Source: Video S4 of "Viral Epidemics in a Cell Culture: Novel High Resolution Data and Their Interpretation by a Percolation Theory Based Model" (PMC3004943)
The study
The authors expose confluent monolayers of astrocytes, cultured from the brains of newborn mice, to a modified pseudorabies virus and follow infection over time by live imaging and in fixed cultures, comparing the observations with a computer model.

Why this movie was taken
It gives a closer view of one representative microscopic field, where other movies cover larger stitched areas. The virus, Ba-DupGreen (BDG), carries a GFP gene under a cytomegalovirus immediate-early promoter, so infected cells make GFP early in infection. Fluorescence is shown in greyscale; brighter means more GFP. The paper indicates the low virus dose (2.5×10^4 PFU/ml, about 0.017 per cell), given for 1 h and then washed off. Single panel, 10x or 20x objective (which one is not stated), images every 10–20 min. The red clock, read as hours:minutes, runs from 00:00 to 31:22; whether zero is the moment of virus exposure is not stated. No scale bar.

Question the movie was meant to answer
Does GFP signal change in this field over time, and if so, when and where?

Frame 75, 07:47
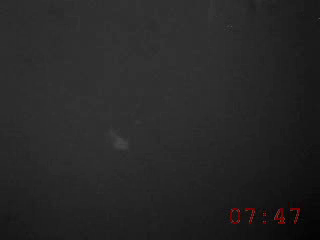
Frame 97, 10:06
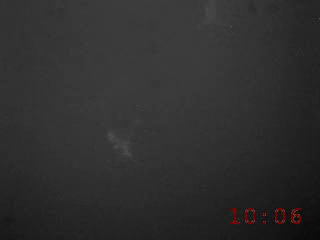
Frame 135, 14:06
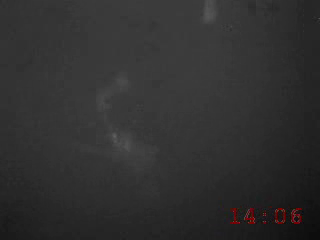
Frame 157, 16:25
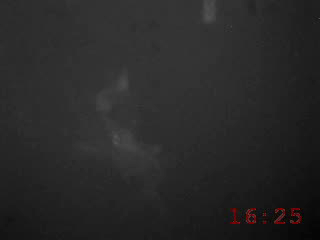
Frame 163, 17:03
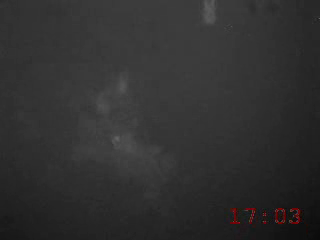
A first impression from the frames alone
A strongly lit infected astrocyte shows no lit neighbour for about 17 hours, while the first cell had them in about 8. Frames: the distant cell rises from a trace near 07:35 to clear, sustained GFP by 10:06. The visible sheet around it stays dark until an oval neighbour lights up at about 24:38, when the plaque margin is already close. The first cell, in the same dish and field, had lit neighbours about 8 hours after its own onset. Established knowledge: early reporter expression does not prove that progeny are made or passed on, and astrocytes can make type I interferon and other antiviral signals. Inference: the distant cell may express the early reporter but release few or no infectious progeny, may have protected its neighbours by paracrine signalling, or may have spread only to cells beyond the field edge. Averaging over plaques would hide such a difference between cells.

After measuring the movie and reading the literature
Some infected astrocytes do not light up neighbours
In a sheet of mouse astrocytes infected with a green-glowing herpesvirus, 2 of 13 early lit cells in a companion movie had no marked neighbour for about 15–21 hours while the other 11 did within about 10 hours; the cell flagged here is cut off by the image edge, so it cannot be shown to be one of the slow ones.

When a few astrocytes in a sheet are infected, does each lit cell become the centre of a plaque? The first reader noted a bright cell at the top edge of Video S4 that seemed to have no lit neighbour for 17 hours, while the first infected cell had them in about 8.

The test that matters most, seeing the sheet above that cell, cannot be run. The cell is cut off by the frame, and S4 matched no S1 or S2 panel. So its special reading stays undecided.

The cell itself is real, appearing at about 07:20 and brightening to 24 h. The first cell appears near 02:20 and gains a neighbour 7.5-9 h later, as claimed. The 17 h is too long. A thin lit process lies between plaque and edge cell from about 18:18 (a check picture); cell bodies to the left and below light at about 22 h, the sheet just below at 23:47. The visible lag is 11 to 16.5 h. Whether edge cell or plaque infected the process cannot be seen. With a matched detector the contrast is about 14 h against 9.5-11.7 h.

Spread here is directional: a patch beside the first cell stayed dark for about 16 h, and an upper-edge seed in annotated Video S6 had a mark above 8.2 h after onset but none below until 11.4 h. Against this, only 2 of 72 half-views of nine other seeds were empty for 14.6 h, both from one cell, so the edge cell is unusual but not decisive.

The sister recording, S1 with S6, gives a cleaner but small case. Two of 13 cells marked before 9 h had no marked neighbour for 21 h (14.7 and 18.1 h by a looser test); the other 11 took at most 9.9 h. Rings around five ordinary seeds brighten by 11.3-12.6 h; theirs do not by 26 h. Against this, both cells look small, beaded or rounded, and a small spot beside each appears early; if those spots are neighbours, the cases fail. Early death or another cell type would explain them as well as failed virus production. None of these causes was tested.

The paper reports uneven spread but places it in the recipient's susceptibility and contact geometry. Unequal progeny from single infected cells is known for HSV-1. Interferon protection is untested, and the surround did light later.

Verdict: observation partly confirmed; a field-edge effect is the likeliest account. What is left as new is a count of 2 in 13 from one recording. The original stitched field and a late-gene reporter would settle it.

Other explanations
(a) Truly poor spreader, early reporter on but little or no progeny passed on (about 26%). For: 2 of 13 early cells in S6 (lone_centre, lone_bottom) have no marked neighbour for 21.0 h by one test, 18.1 and 14.7 h by the looser half-plane test; the other 11 of 13 took 1.1-9.9 h. Pixel rings round both stay at background to 26 h, while 5 of 5 ordinary seeds' rings rise at 11.3-12.6 h. Against: a small second spot appears beside lone_centre by frame 151 (about 6.5 h) and a bead above lone_bottom by 10:57; I read them as fragments or parts of the same cell, but if either is a neighbour that case fails. Both cells are small, beaded or rounded, and lone_centre's core dims below its starting level by about 25 h, unlike the brightening S4 cell. Ring means would miss one small neighbour. Progeny was not measured. (b) Paracrine antiviral protection (about 4%): untested; against, the same surround lights at 21-24 h as the plaque arrives. (c) The process at 18:18 is the edge cell's own offspring, giving an 11 h lag: possible, origin unresolved, counted under the main account. (d) Dim neighbours missed in the darker right side (about 3%): contrasts of 0.03-0.04 were detected nearby, fainter ones not excluded.

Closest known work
Nearest: PMC6570482 (passages opened): HSV-1, single human fibroblasts; most infected cells give no or few progeny, and antiviral signalling arises in a rare abortively infected group. Same: alphaherpesvirus infection outcome differs between cells. Differs: antiviral cells are reporter-negative, and spread to neighbours in a sheet is not the readout in passages read. PMC12455958 (passages opened): progeny per HSV-1-infected keratinocyte spans three orders of magnitude; same: unequal output from infected cells; differs: sorted cells. PMC10374626 and PMC4587671: not opened, abstracts only. PMC3004943 (source, opened): uneven spread in this very system. Left as new: only a per-cell lag count, 2 of 13, in one PRV astrocyte recording.

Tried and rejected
Multi-scale template matching of S4 to S1-S3 favoured tiny templates and was uninformative. Whole-panel matching with flips found no S4 match in S1 or S2, while S5 matched S1 lower-left (0.65 v 0.35 next); S3 not tried this way. Globally normalised thresholds gave 21-22 h for most edge regions at once because brightness steps inflate the baseline; replaced by local contrast. First S6 extraction ran out of memory. Fig 8A could not be registered to S4, file not in sandbox. Lone-cell ring onsets of 31-35 h are not used as lags, because the far reference brightens as the sheet fills. My first version counted 'about 11' early cells; a check lists 13 marked before 9 h, of which a check used 11. Shortest lags (1.1-1.4 h) probably reflect adjacent seeds or shifting marks.

